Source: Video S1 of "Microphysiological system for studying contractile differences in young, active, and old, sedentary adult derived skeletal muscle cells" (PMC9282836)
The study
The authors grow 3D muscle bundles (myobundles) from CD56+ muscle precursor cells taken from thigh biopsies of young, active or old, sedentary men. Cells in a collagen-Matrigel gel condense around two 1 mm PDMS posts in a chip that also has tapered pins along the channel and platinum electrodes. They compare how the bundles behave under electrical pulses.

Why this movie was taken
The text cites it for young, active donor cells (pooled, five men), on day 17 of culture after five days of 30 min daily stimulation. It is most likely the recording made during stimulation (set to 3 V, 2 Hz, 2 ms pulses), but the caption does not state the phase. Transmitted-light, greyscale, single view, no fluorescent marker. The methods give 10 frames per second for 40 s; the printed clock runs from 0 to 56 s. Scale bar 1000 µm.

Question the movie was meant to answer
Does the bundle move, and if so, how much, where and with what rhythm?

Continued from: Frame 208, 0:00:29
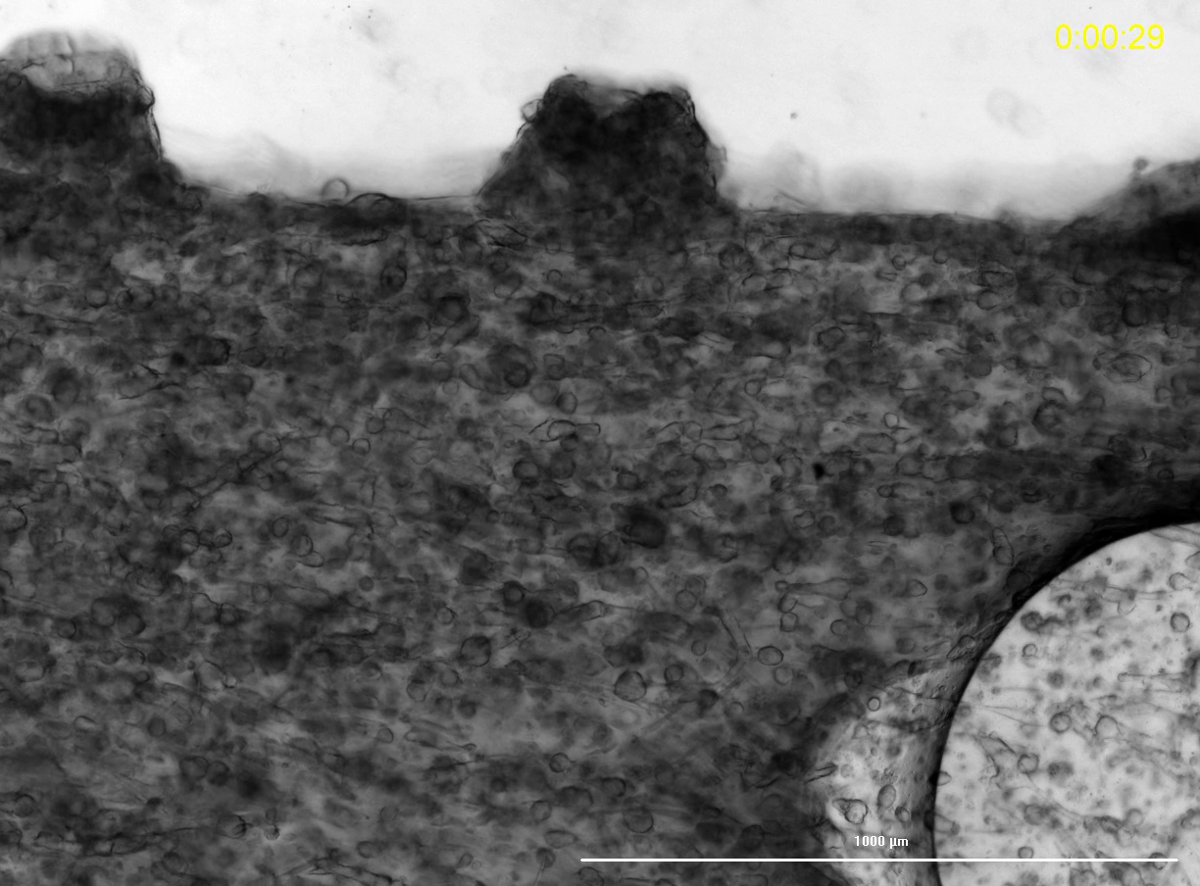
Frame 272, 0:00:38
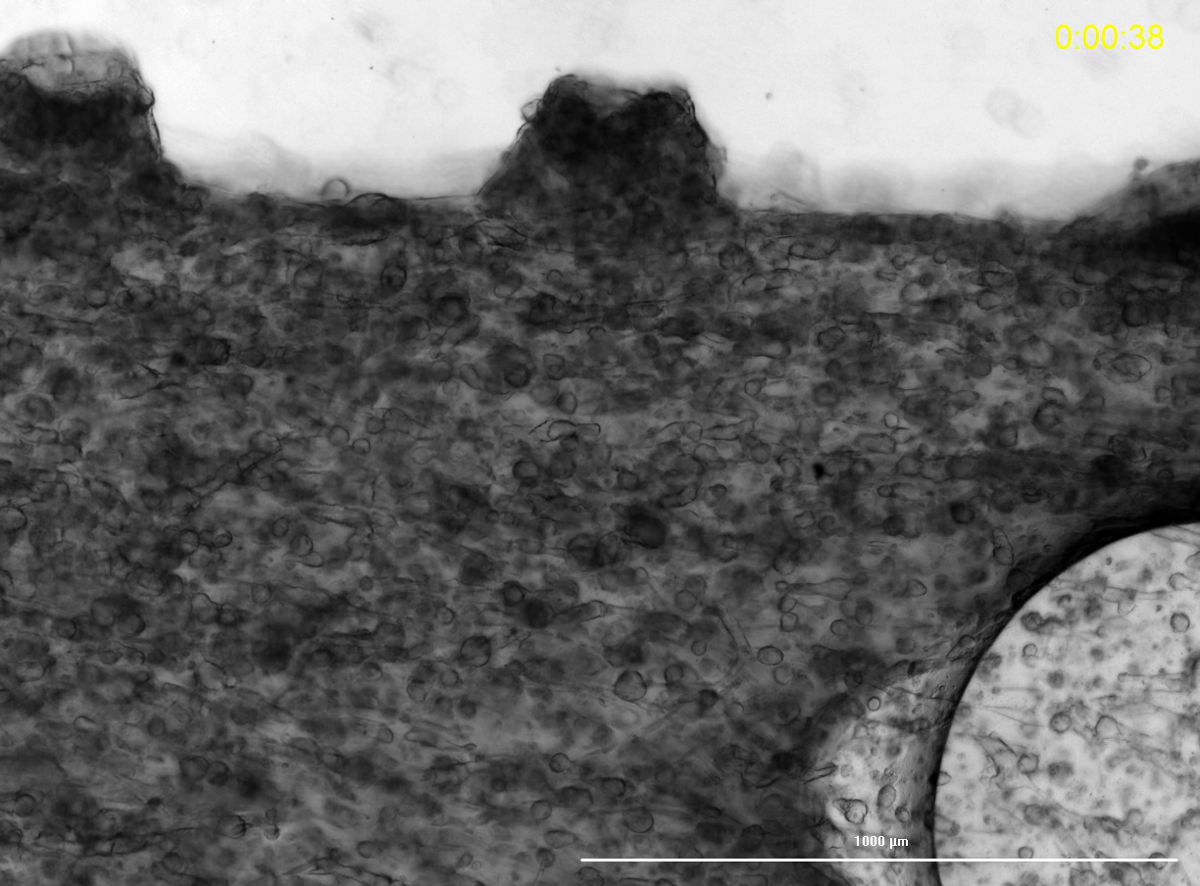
The bundle is still contracting at two twitches per second, 18 more in nine seconds, and it does so unevenly. The free edge between the central pin and the pin nearest the post hardly moves, by less than 0.1 µm, and the rounded cells just beneath it keep their places. The thin tissue where the band parts around the post is as still. Over the same twitches, the free edge on the other side of the central pin swings about 0.7 µm and the far pin's tissue about 1 µm.

Anchorage probably explains much of this: central pin and post hold the near end from both sides, so myotubes there would work almost isometrically, while tissue farther away adds up the shortening. Fewer active myotubes near the post would look alike. The stroke is as large as in the previous interval, so there is no sign of fatigue, and the band relaxes back to the same taut edge each time.

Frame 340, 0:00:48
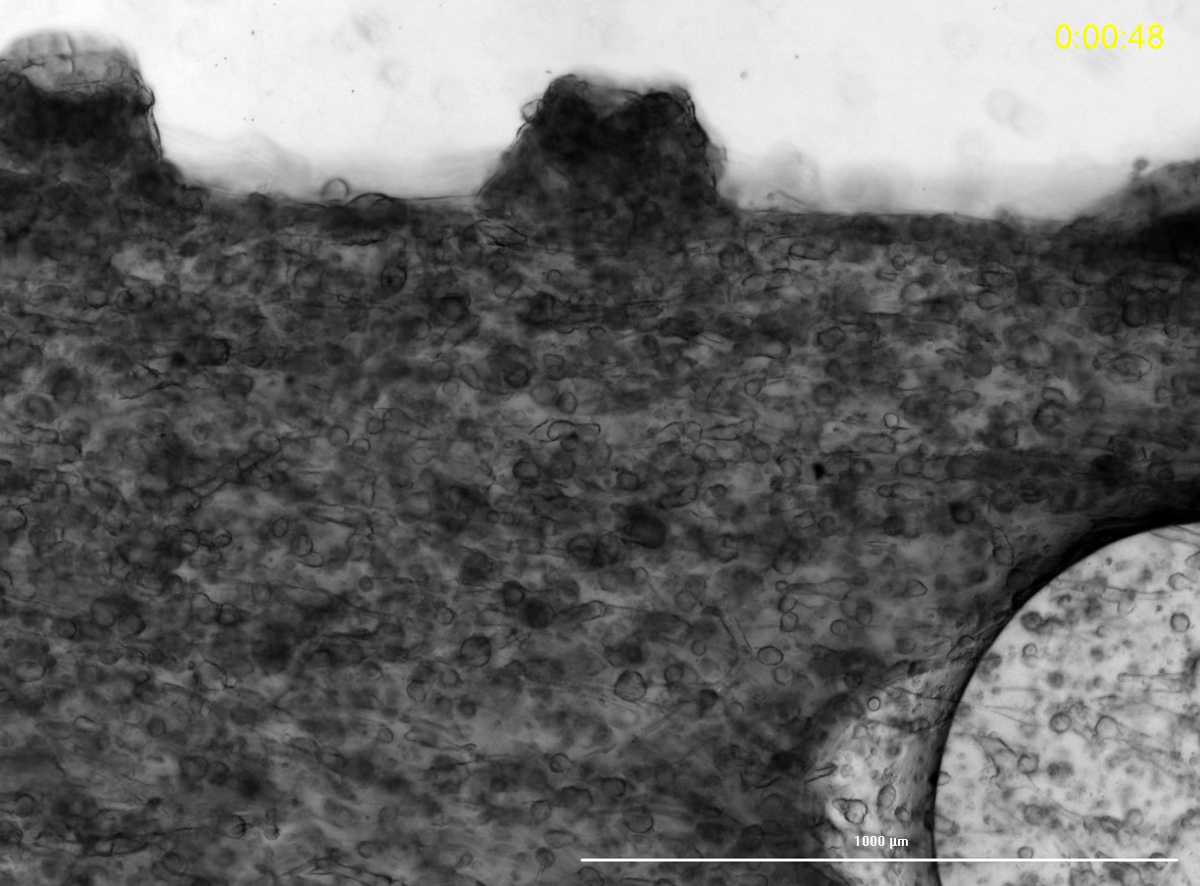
The bundle holds its rhythm of two twitches per second for ten more seconds, with the inward stroke on the far span still about 0.7 µm and the latest twitch just past its peak. Around the 46th second one twitch pulls the tissue inward as usual but shows little movement along the band. The rhythm then carries on in step, so this is not a lasting lapse, and a brief fault in the recording could also cause it.

The pattern tells where shortening goes. With each twitch, the far pin's tissue moves toward the post end while the central pin's tissue barely moves, and slightly the other way, so the stretch of band between them shortens by about 1 µm. The free span between the central pin and the pin nearest the post stays nearly still. The contraction is therefore uneven along the band, although whether the active myotubes or the stiffness of their anchorage is uneven cannot be told from displacement. Beside the fixed ends, force could rise with almost no movement.

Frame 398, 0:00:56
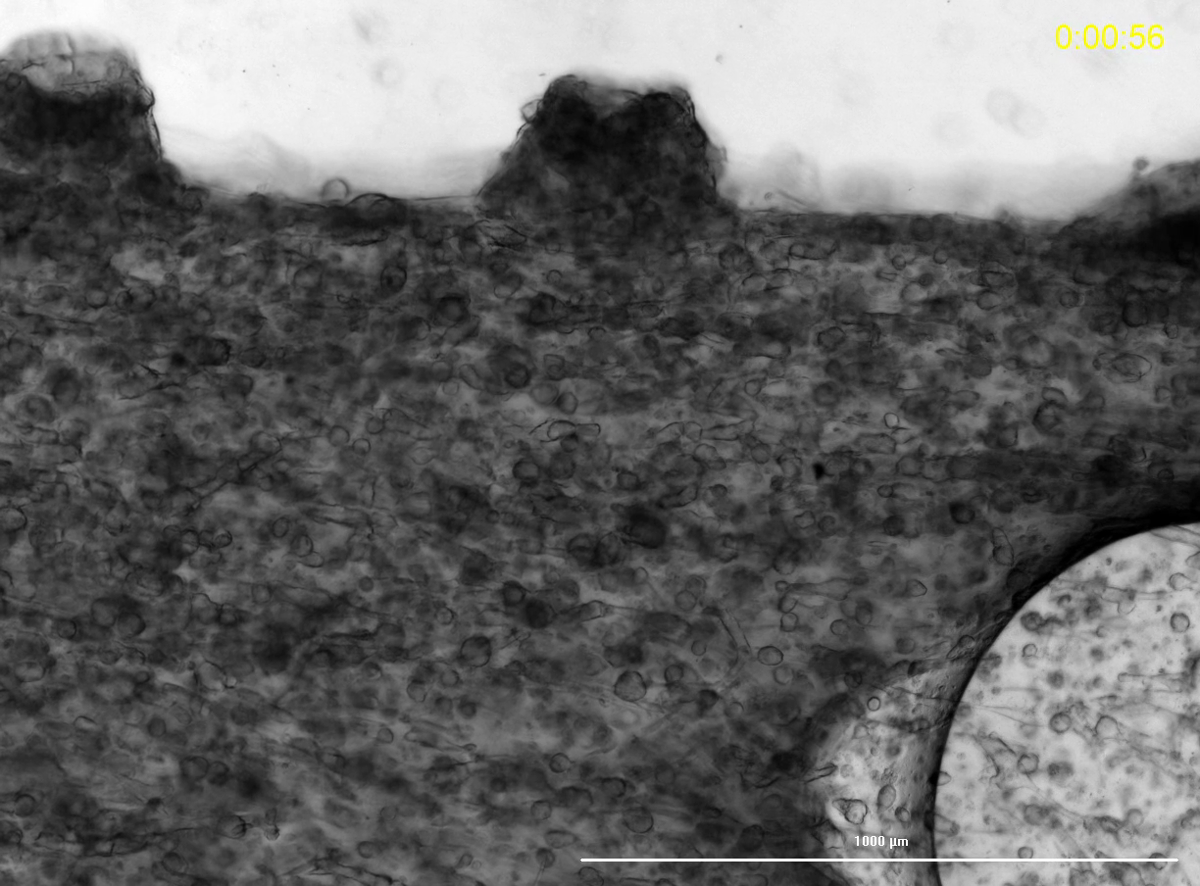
The bundle ends the movie still twitching twice a second, 16 times in the last eight seconds, with its last twitch relaxing in the final frames. On the span between the far and central pins, the cell perched on the free edge and the oval cell beneath it still swing inward by about 0.65 µm, close to their stroke at the start. The far pin's tissue moves about 1 µm toward the post end.

Over the whole 56 s the bundle gives about 110 twitches at 1.98 per second by the printed clock, in step from beginning to end. Such regularity at the set rate makes electrical pacing much more likely than spontaneous beating, so enough myotubes are probably excitable, coupled to calcium release and able to pull. They do so weakly in displacement: the many rounded cells, the matrix and firm anchorage probably absorb most of the stroke. Displacement does not give force, so calcium imaging or force measurement locked to the pulses would still be needed to say how strong the myotubes are.

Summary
In a contractile myobundle, an electrical pulse depolarises fused myotubes, calcium leaves the sarcoplasmic reticulum, and myosin pulls on actin. Post and pins let that force become tension along the bundle, and SERCA then ends the twitch. This bundle showed the anchorage and a small, regular contraction. At 0:00 compacted tissue already wrapped the post, gripped the pins and held a taut edge between them, and within the first second it twitched and relaxed. It then twitched about twice a second to the end. In each twitch the tissue on the pin farthest from the post moved about 1 µm toward the post end, the free edge beside it about 0.7 µm inward, and the post hardly at all. Each twitch rose within about 0.14 s and was largely over 0.2-0.3 s after its peak. Between twitches the tissue returned to nearly the same place, so it neither crept by more than a few tenths of a micrometre relative to the post nor lost its grip. The kymograph looks straight because its line crosses the one free span that barely moves; the slanted streak around frames 220-258 is a passing particle.

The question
The bundle moves, a little and rhythmically. How much: about 1 µm at most in the view, too little to see by eye, roughly 0.1% shortening between the far and central pins. Where: most at the far pin and the span beside it, less than half as much in the middle of the band, about 0.4 µm lengthwise in the narrow strip beside the post, and under 0.1 µm on the free span nearest the post and at the post itself. Rhythm: about 110 twitches in 56 s, 1.98 per second by the printed clock, steady throughout, with no build-up; only the lengthwise stroke at the far pin falls by about a tenth after the first ten seconds. The rate matches the 2 Hz setting, so this is most likely the stimulation phase, and it supports the printed clock over the stated 10 frames per second. The paper's second recording, whose donors and phase I do not know, moves up to about ten times as far at the same rate, with its post equally still. The answer is partial for function: displacement against stiff anchors does not give force, and neither pulses nor calcium are recorded, so pacing is inferred from the rate.

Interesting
Rounded profiles remain abundant among the myotube-like ones on day 17. They could be unfused or non-myogenic cells, dying cells or swollen myotube segments, and could dilute force. I am sure of their abundance but not their identity. Staining for desmin, myosin heavy chain, nuclei and cleaved caspase-3 would distinguish these.

Cells and elongated profiles also appear within the outline of the transparent post. Tissue may have spread above or beneath it, adding an attachment that shunts load away from the band. I am fairly sure cells overlap the post, but not of their depth. Confocal stacks, then cutting that layer while tracking recoil, would test this.

Movement is largest far from the post and almost absent on the span beside it. Anchorage at both ends of that near span may make its myotubes work isometrically, or fewer of them may be active. I am confident of the pattern and unsure of the cause. Calcium imaging across the band during pulses, with local stiffness mapping, would separate the two.

